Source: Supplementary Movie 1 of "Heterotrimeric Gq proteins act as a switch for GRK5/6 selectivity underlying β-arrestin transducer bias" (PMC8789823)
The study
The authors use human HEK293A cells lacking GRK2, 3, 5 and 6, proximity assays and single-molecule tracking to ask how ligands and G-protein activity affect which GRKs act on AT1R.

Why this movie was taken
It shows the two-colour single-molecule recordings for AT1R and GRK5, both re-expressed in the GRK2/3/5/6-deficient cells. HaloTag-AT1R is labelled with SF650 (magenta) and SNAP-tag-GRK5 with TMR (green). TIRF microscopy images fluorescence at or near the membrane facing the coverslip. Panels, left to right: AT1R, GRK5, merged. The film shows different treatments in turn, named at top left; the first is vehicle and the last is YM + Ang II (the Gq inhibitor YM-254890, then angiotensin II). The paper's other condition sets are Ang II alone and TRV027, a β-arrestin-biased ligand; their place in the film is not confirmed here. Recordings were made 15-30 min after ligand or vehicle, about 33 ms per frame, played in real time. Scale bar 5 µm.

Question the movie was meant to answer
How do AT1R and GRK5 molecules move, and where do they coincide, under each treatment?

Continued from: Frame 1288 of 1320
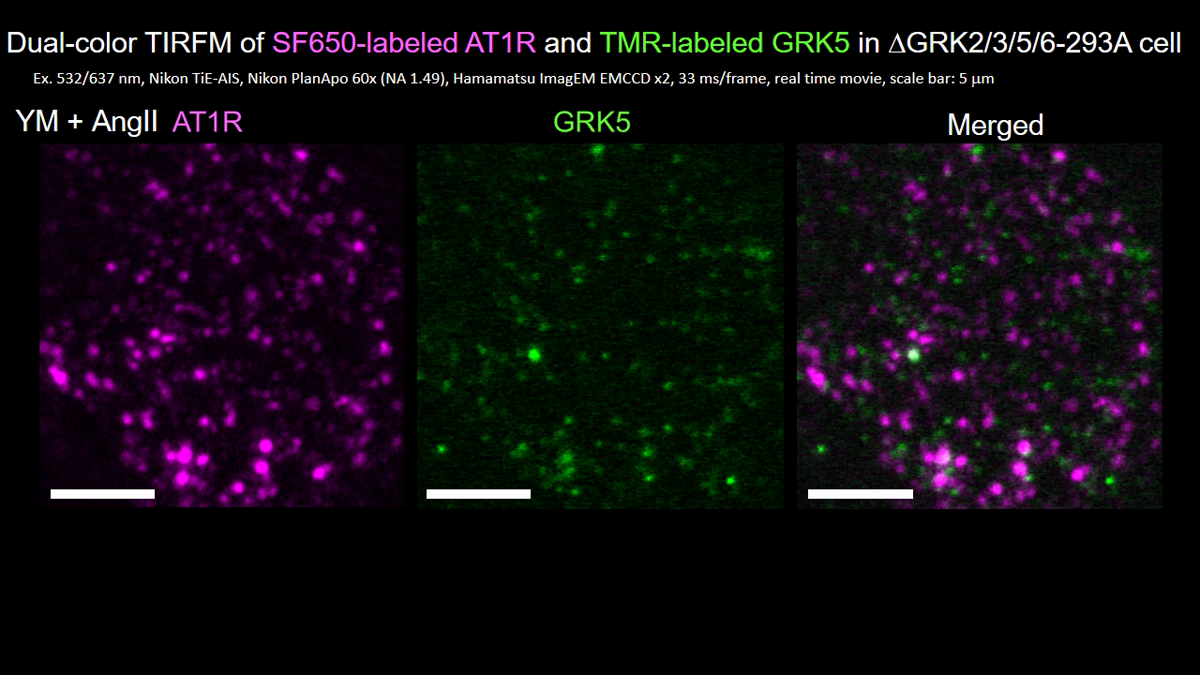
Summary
AT1R sits in the adherent membrane, and GRK5 probably reaches it by diffusing along the inner leaflet on its lipid anchor. The film samples one cell per treatment, 15-30 min after ligand, so it compares states and does not show a response unfolding. Each treatment holds about 9 s of motion, with held images between.

Under vehicle, AT1R formed many scattered, moving puncta and a few persistent assemblies. Most GRK5 moved quickly, yet one AT1R assembly carried some GRK5 for the whole recording. Under Ang II, AT1R was gathered into bright, slow groups, where GRK5 stayed for about 1 to 5 s. Under TRV027, GRK5 persisted on one large AT1R assembly for about 5 s and travelled with it, while other bright assemblies had little kinase. With Gq blocked before Ang II, AT1R was densely clustered and the least mobile, and GRK5 stayed at one receptor pair for about 3.6 s.

GRK5 thinned within every recording, probably largely by bleaching. AT1R clustered without strong Gq signalling, but receptor conformation alone may not suffice: with GRK2 in place of GRK5, in the companion film, TRV027-treated AT1R stayed dim, scattered and mobile, whereas Ang II, with or without YM, still gave clusters. A kinase that can act without Gq, such as GRK5, may be needed. That comparison is also one cell each, and the TRV027 cell had little AT1R signal.

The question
The movie answers this partly. GRK5 is mostly mobile under every treatment, and its overall mobility hardly differs between them. AT1R is more mobile under vehicle (frames 31-304) than under Ang II (364-640), TRV027 (673-949) or YM + Ang II (1000-1273). At any moment the two signals overlap slightly more than chance in all four cells, vehicle included. GRK5 spots still for half a second fell on the most AT1R-rich tenth of the membrane 18% of the time under TRV027 against 10% expected by chance, 16% against 11% under Ang II, 13% against 10% under YM + Ang II, and 13% against 12% under vehicle. So lasting overlap is clearest with TRV027 and barely above chance without ligand.

Joint movement is clearest under TRV027 (712-826, and more faintly 859-949); under YM + Ang II, one very bright body and its AT1R move step for step (1000-1273). These look like shared vesicles, so they do not prove direct binding. One cell per treatment, bleaching, differing densities and receptor-free GRK5 arrests prevent a firm ranking of treatments or isolating Gq's effect.

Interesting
GRK5 rides with AT1R on a mobile structure under TRV027. Kinase might therefore accompany receptors into endosomes. Shared movement is fairly certain; the structure's identity is not. Three-colour TIRF with clathrin, β-arrestin or Rab5, plus microtubule disruption, would test this.

GRK5 loading does not follow AT1R brightness: the brightest TRV027 assembly had only brief kinase, while a dim group held it for seconds. Assemblies may differ in age, phosphorylation, arrestin occupancy or PIP2. I am moderately confident of the pattern but unsure of the cause. Arrestin and PIP2 reporters, or a phosphorylation-deficient AT1R tail, could separate these.

GRK5's longest arrests were without visible AT1R: more than 5 s under vehicle, nearly 9 s under TRV027 and the whole recording under YM + Ang II. Several ended in a single step, as one molecule would. It may bind PIP2-rich domains, cytoskeleton or unlabelled receptors, but similar spots outside the cell make glass-bound dye a serious alternative. Confidence in a biological cause is low. Cells without AT1R, a lipid-binding GRK5 mutant and SNAP-free dye controls would test it.

